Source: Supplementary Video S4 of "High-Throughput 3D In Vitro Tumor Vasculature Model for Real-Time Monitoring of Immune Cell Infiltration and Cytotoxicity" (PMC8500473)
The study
The authors grow human endothelial cells (HUVECs), lung fibroblasts and colorectal cancer cells together in a fibrin gel on an injection-molded microfluidic platform. After 5 days the gel contains perfusable vessels and cancer cell clusters. Primary human natural killer (NK) cells are then introduced into the vessels by gravity-driven flow, and the cultures are imaged live for 24 h at 37°C. Six cancer lines are compared.

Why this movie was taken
It is a cropped view of one culture made with the cancer line SW48. Red is lectin on the endothelial cells (vessels); green is EpCAM on the cancer cells; white is NK cells labelled with CellTrace Far Red; blue reports dead cells. Fibroblasts have no stated label. Single panel. The printed clock, apparently hours:minutes, runs from 12:00 to 22:40 over 129 frames, so about 5 min apart. The NK cell concentration for this clip is not stated. Scale bar 100 µm.

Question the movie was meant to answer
Where are the NK cells over time, and does the state of the cancer cells or of the vessels change while they are present?

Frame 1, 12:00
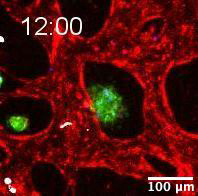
This culture rebuilds the route an NK cell must take from blood to tumour. HUVECs have assembled into broad, interconnected, lectin-labelled vessels that enclose islands of fibrin gel, and the EpCAM-positive SW48 cells sit as clusters inside those islands. Fibroblasts, unlabelled here, probably share the gel and support the vessels with matrix and growth factors. NK cells arrive through the lumen, so to kill they must adhere to endothelium, cross it, migrate through fibrin and form a contact with a target. In other work, such contacts deliver perforin and granzymes, which kill the target. The movie tests how far along this route they get, and whether tumour or vessel changes.

At 12:00 the vessel walls are continuous, and the central cluster, about 70 µm across, abuts one wall, so the barrier there is short. A smaller, compact cluster occupies the neighbouring island. The few NK cells lie over or beside vessels, none clearly on the central cluster. One is stretched to about 25 µm, a shape typical of a crawling lymphocyte, while others are rounded; a flattened view cannot say whether they are inside the lumen. The death reporter already marks a small patch in the upper part of the central cluster, so some death probably predates this clip, from an unknown cause.

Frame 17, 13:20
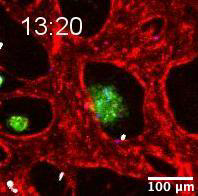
The NK cells are patrolling, and none has settled on a tumour cluster. The mobile ones change position at every look. If successive sightings are the same cells, they travel roughly 3-11 µm/min, consistent with active lymphocyte crawling and far slower than free flow. The stretched cell probably moved to the lower gel island, which an NK cell enters by 12:25 and crosses within about 10 min. Another comes down the vessel, brushes the central cluster's vessel-side edge at 12:40-12:45, then loops through the vessel below and reaches the island's lower margin by 13:20. A third follows the wall of the smaller cluster's island from 12:50 and passes on by 13:15 without approaching the tumour cells. Being over gel suggests extravasation but does not prove it in a flattened view. The pair in the lower-left vessel region and the cell at the field's edge barely move, so they are probably firmly adherent or trapped.

Both EpCAM-positive clusters keep their size and shape, and the vessels stay continuous. A small death-reporter spot appears on the lower wall of the central island by 12:15, about an hour before an NK cell reaches it, so that later encounter cannot explain it; the identity of the dying cell is unclear.

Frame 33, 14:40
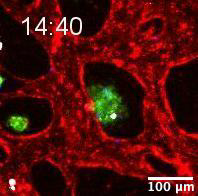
An NK cell has now settled on the central SW48 cluster, the first in this clip to do so. The likeliest track is that of a patroller: it enters the island's gel at 13:20-13:35, comes within about 30 µm of the tumour cells, returns over the vessel by 13:45, reaches the wall beside the cluster at 14:15-14:20, touches the cluster's lower edge at 14:25 and lies over EpCAM-positive cells from 14:30, hardly moving in the next 10 min. Its earlier pace, about 3 µm/min, suggests active crawling, and the route probably crosses endothelium where vessel and tumour abut, though a flattened view cannot prove crossing or contact. Its identity is least certain at 13:50, when it merges with another NK cell. A follower is still separate at the wall at 14:35, so it is not the arrival.

Proximity alone does not hold these cells. The one at the cluster's vessel-side edge at 13:45 had arrived through the vessel at roughly 14-17 µm/min, if one cell, and is gone within minutes.

The cluster's size, its pre-existing death signal and the vessel walls show no clear change. If a cytotoxic contact is forming, it is too recent to judge.

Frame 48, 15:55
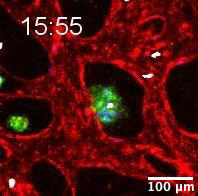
The NK cell that reached the central SW48 cluster has now stayed on it for about 85 min, and tumour cells around its landing site appear to be dying. If it is one cell throughout, it slowed to under 1 µm/min, while another, if also a single cell, circled the island over the vessels at roughly 8-10 µm/min. This sustained slowing makes real contact more likely than chance overlap.

Death signal appears beside it at 14:50, about 20 min after it landed, and is clear on its gel-facing side by 14:55. From 15:05 it builds in the lower core, and by 15:55 it covers much of the cluster's lower part, while the NK cell has crept about 25 µm into the middle. That order and location fit perforin-granzyme killing, probably followed by a search for new targets. Some signal was already present at the lower margin, so spontaneous death cannot be excluded.

A second NK cell, probably the one that followed the first to the wall, skims the cluster's upper margin from 14:45 to about 15:10, then crosses the gel to the opposite wall by 15:20. No new death follows at that margin by 15:55, so a brief passage does not suffice there. The neighbouring cluster, without an NK cell, shows no new death, and the vessel walls remain continuous, so any damage appears local.

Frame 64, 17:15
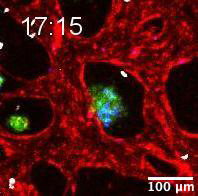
The NK cell has left the central SW48 cluster after a stay of over two hours, while death in the cluster has continued. If it is one cell throughout, it edged upward through the cluster until 16:35, advancing only about 0.5 µm/min because it moved back and forth, and stretched out at the upper margin by 16:50. It was off the cluster by 16:55, crossed the gel to the opposite wall by 17:05 and followed that wall upward to 17:15, at roughly 3-6 µm/min. This return to crawling speed suggests it detached alive and motile. In other work most NK cells survive killing several targets (PMC1828617).

Death signal now fills more of the cluster's lower and middle parts and is somewhat stronger near the top. EpCAM falls only slightly near the top and is otherwise nearly unchanged, so dying cells stay in place and keep their marker. Further death after departure fits cells already committed to dying, though spontaneous death remains possible.

Another NK cell, probably the one that skimmed the cluster earlier, passes over the vessel into the right-hand gel island, shows branched protrusions there at 16:10-16:20 and returns to its wall by 16:50, suggesting an extravasated cell probing fibrin. A faintly labelled one, probably out of focus, appears near the smaller cluster at 16:50 and 17:15 without visible new death. Vessel walls stay continuous.

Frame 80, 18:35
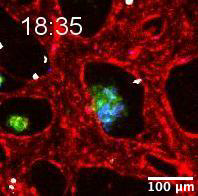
The central SW48 cluster keeps dying without any NK cell seen on it, but more slowly. By 18:35 the death reporter is brighter and broader through its lower half and the margin facing open gel, covering about a quarter more area than at 17:15, while EpCAM-positive areas persist between dying patches. About 100 minutes after the NK cell left, this favours delayed death of cells already hit, though spontaneous death or spread from dying neighbours remains possible.

The likely departed NK cell stays alive and motile. It patrols the island's upper wall at roughly 1-4 µm/min, slowing around 17:40-17:55, and ends about 40 µm from the cluster without having returned. It may be following the endothelium or nearby matrix.

In the upper-left island, an elongated NK cell apparently crosses at about 5 µm/min to a small death spot at the wall by 18:20. That spot was already present and does not grow, so the visitor did not cause it. The smaller cluster shows no new death despite the faint NK cell seen nearby earlier. Vessel walls remain continuous.

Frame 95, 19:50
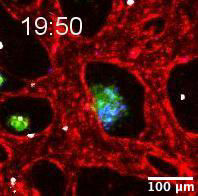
An NK cell has now engaged the smaller SW48 cluster, but so far without visible killing. It reaches the cluster's edge by 19:00 and, if one cell throughout, stays at or over the EpCAM-positive cells to 19:50, shifting about 2 µm/min within the cluster. Such confinement suggests contact, yet no clear death signal appears within 50 minutes, whereas the central cluster showed it about 20 minutes after its NK cell landed. This NK cell may not have degranulated, its targets may be resisting or dying slowly, or it may lie above or below them. Another NK cell crosses this island from its upper wall from about 19:15 and reaches the lower wall by 19:30.

The likely departed killer moves on to the same island. It crosses the gel at roughly 3-5 µm/min, passes the central cluster's top at 18:50, pauses near its upper-left margin until 19:10, then crosses the intervening vessel at about 4-8 µm/min, entering the neighbouring island at about 19:35. By 19:50 it lies on the lower wall about 10 µm from the smaller cluster. If this track is one cell, it passed through two vessel walls or along them, still motile after a long engagement. Death in the central cluster has nearly plateaued, with EpCAM-positive areas remaining. A further NK cell apparently passes from vessel into the right-hand island between 19:10 and 19:25, probably by extravasation. Vessel walls remain continuous.

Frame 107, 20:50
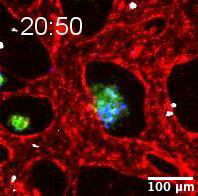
The smaller SW48 cluster starts to die shortly after two NK cells leave it. The resident NK cell slips to the lower margin by 20:00, after about an hour at the cluster, and is no longer clearly seen there. The likely killer from the central cluster lies against the lower-left margin at 19:55-20:00, rounds the left edge at 20:05 and is leaving at the field's edge by 20:10, while an NK cell sits just above the cluster. None remains by 20:20. A faint death signal then rises at the lower-left margin at about 20:35-20:40, some 35-40 minutes after that contact and within about 10 µm of it, and is stronger by 20:50. This fits delayed killing, by the passing cell or by slow damage from the resident, but spontaneous death is not excluded and the dying cell's EpCAM status is unclear at the edge.

Another NK cell, probably one seen over the neighbouring vessel at 19:50, stretches and crawls at about 3-5 µm/min to the wall abutting the central cluster by 20:10, then is gone by 20:20. Death in that cluster stays near its plateau, with EpCAM-positive areas persisting.

The NK cell in the right-hand island wanders at about 1-6 µm/min within its outline, strengthening the case that it extravasated. By 20:50 another, arriving from the vessel below, lies about 20 µm from it at the wall; chance or attraction could explain the meeting. Vessel walls remain continuous.

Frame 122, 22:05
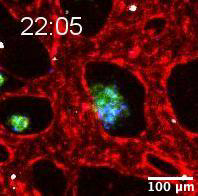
Death is now spreading through the smaller SW48 cluster, although no NK cell is seen on it in this interval. Its death signal strengthens sharply at the lower-left margin between 20:55 and 21:05, then rises in the upper part and along the opposite margin from about 21:20, while EpCAM persists across the cluster. The last NK cells touched it at about 20:05-20:10, and one passes about 15 µm away at 20:55-21:00, after the signal had already begun. Delayed death after those contacts, with further hit cells failing later, is the likeliest reading. Spontaneous death, spread between neighbours or an unseen visit would look similar.

NK cells otherwise keep patrolling. One leaves the right-hand island's wall and, if a single cell, makes almost a full circuit of the central island over or beside the vessels at roughly 7-12 µm/min, reaching the wall beside the cluster at 21:30 without staying. A second follows part of the same ring at a similar pace. Neither adds visible death; the central cluster remains on its plateau. An NK cell overlies the cluster at the field's edge at 21:50, but is gone by 22:05. Another wanders in or along the right-hand island, supporting extravasation. Vessel walls remain continuous.

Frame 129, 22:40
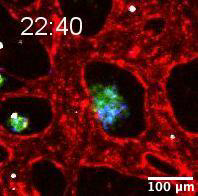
An NK cell reaches the smaller SW48 cluster as the movie ends. It enters the gel island from the field's edge at about 22:25 and, if one cell throughout, moves at roughly 2-6 µm/min to overlie the cluster's upper margin by 22:40. Crossing open gel suggests an extravasated cell crawling through fibrin. Chance, chemokines or signals from dying cells could have brought it here.

Death signal at the cluster's lower margin and in its upper part was already present and changes little, so this visitor did not start it. A pale patch on the opposite margin stays in place and probably marks death signal overlapping EpCAM and lectin signals that were there before, not a resting NK cell.

The central cluster's death stays on its plateau, with EpCAM-positive areas remaining, and the vessels stay continuous. Overall, NK cells mostly patrolled. The long contact from 14:30 remains the best evidence for local killing. In the smaller cluster death began within an hour of NK contact and close to where one NK cell had lain, which supports killing less firmly, and spontaneous death remains possible.

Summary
This culture makes NK cells take the route from blood to tumour: travel in HUVEC vessels, cross the endothelium, crawl through fibrin and contact EpCAM-positive SW48 cells. From 12:00 the NK cells mostly patrolled, usually at 3-12 µm/min, while a few at the lower-left vessel and field edge barely moved, probably adherent or trapped. The central cluster already held a small dead patch. By 14:30 an NK cell lay over that cluster; it slowed to about 1 µm/min and stayed until about 16:50. Death signal appeared beside it at 14:50 and covered much of the lower cluster by 15:55. After the NK cell left, death spread more slowly until 18:35, as expected if cells already hit die late, then nearly plateaued with EpCAM-positive areas remaining. One NK cell occupied the smaller cluster from 19:00 to about 20:00, and the likely killer from the central cluster passed along its lower-left margin at 19:55-20:05. Death signal rose there from about 20:35 and spread through the cluster by 22:05. Another NK cell arrived at 22:40. The vessels remained continuous throughout.

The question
The movie answers this partly. NK cell positions are clear at each time: mainly over or beside vessels, sometimes over gel islands, and occasionally on clusters (14:30-16:50, 19:00-20:10, 22:40). Identities between frames are inferred, and a flattened view cannot prove extravasation or contact. The cancer cells clearly change: death in the central cluster is limited at 12:00 and 14:40, extensive by 18:35 and similar at 20:50 and 22:40. The smaller cluster shows no death signal at 19:50, a faint one by 20:50 and a clear one by 22:40. The wider view of this culture (Video S3) partly serves as a control: the central cluster's death signal was flat or falling for hours before the NK cell settled, and several clusters without a lasting NK visit stayed dark. However, one cluster with no NK cell seen on it also gained signal late, so spontaneous death or missed contacts occur. Timing and place support NK killing in the central cluster, but without an NK-free culture causation is unproven. The vessels show no visible breakdown or major remodelling; permeability was not measured.

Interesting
First, about two-thirds of the central cluster's new death accrued while the NK cell was present, and the rest over the following hours, with EpCAM-positive areas left. One NK cell may hit several targets that die at different times, while others resist or go untouched. I am moderately sure of the sequence, less of the cause. Test it with a granzyme B activity reporter, perforin-deficient NK cells and NK-free controls.

Second, death in the smaller cluster began about 35-40 minutes after NK contact at the same margin, slower than the 20 minutes in the central cluster. Two NK cells had been there, so damage may have added up, as shown for cytotoxic T cells on melanoma cells (PMC8410835). Slow killing by either cell or spontaneous death would also fit; my confidence in a link is moderate to low. Volumetric imaging with a calcium or caspase reporter in SW48 cells would separate these.

Third, the likely killer left, kept crawling and probably visited the second cluster about three hours after leaving the first, which would make it a candidate serial killer. Human NK cells can kill several targets, losing perforin and granzyme B as they do so (PMC1828617), so its second contact may have been weaker. Confidence is low because the track is inferred at 5-min steps. Track individually barcoded NK cells with a degranulation reporter, and add fresh NK cells.

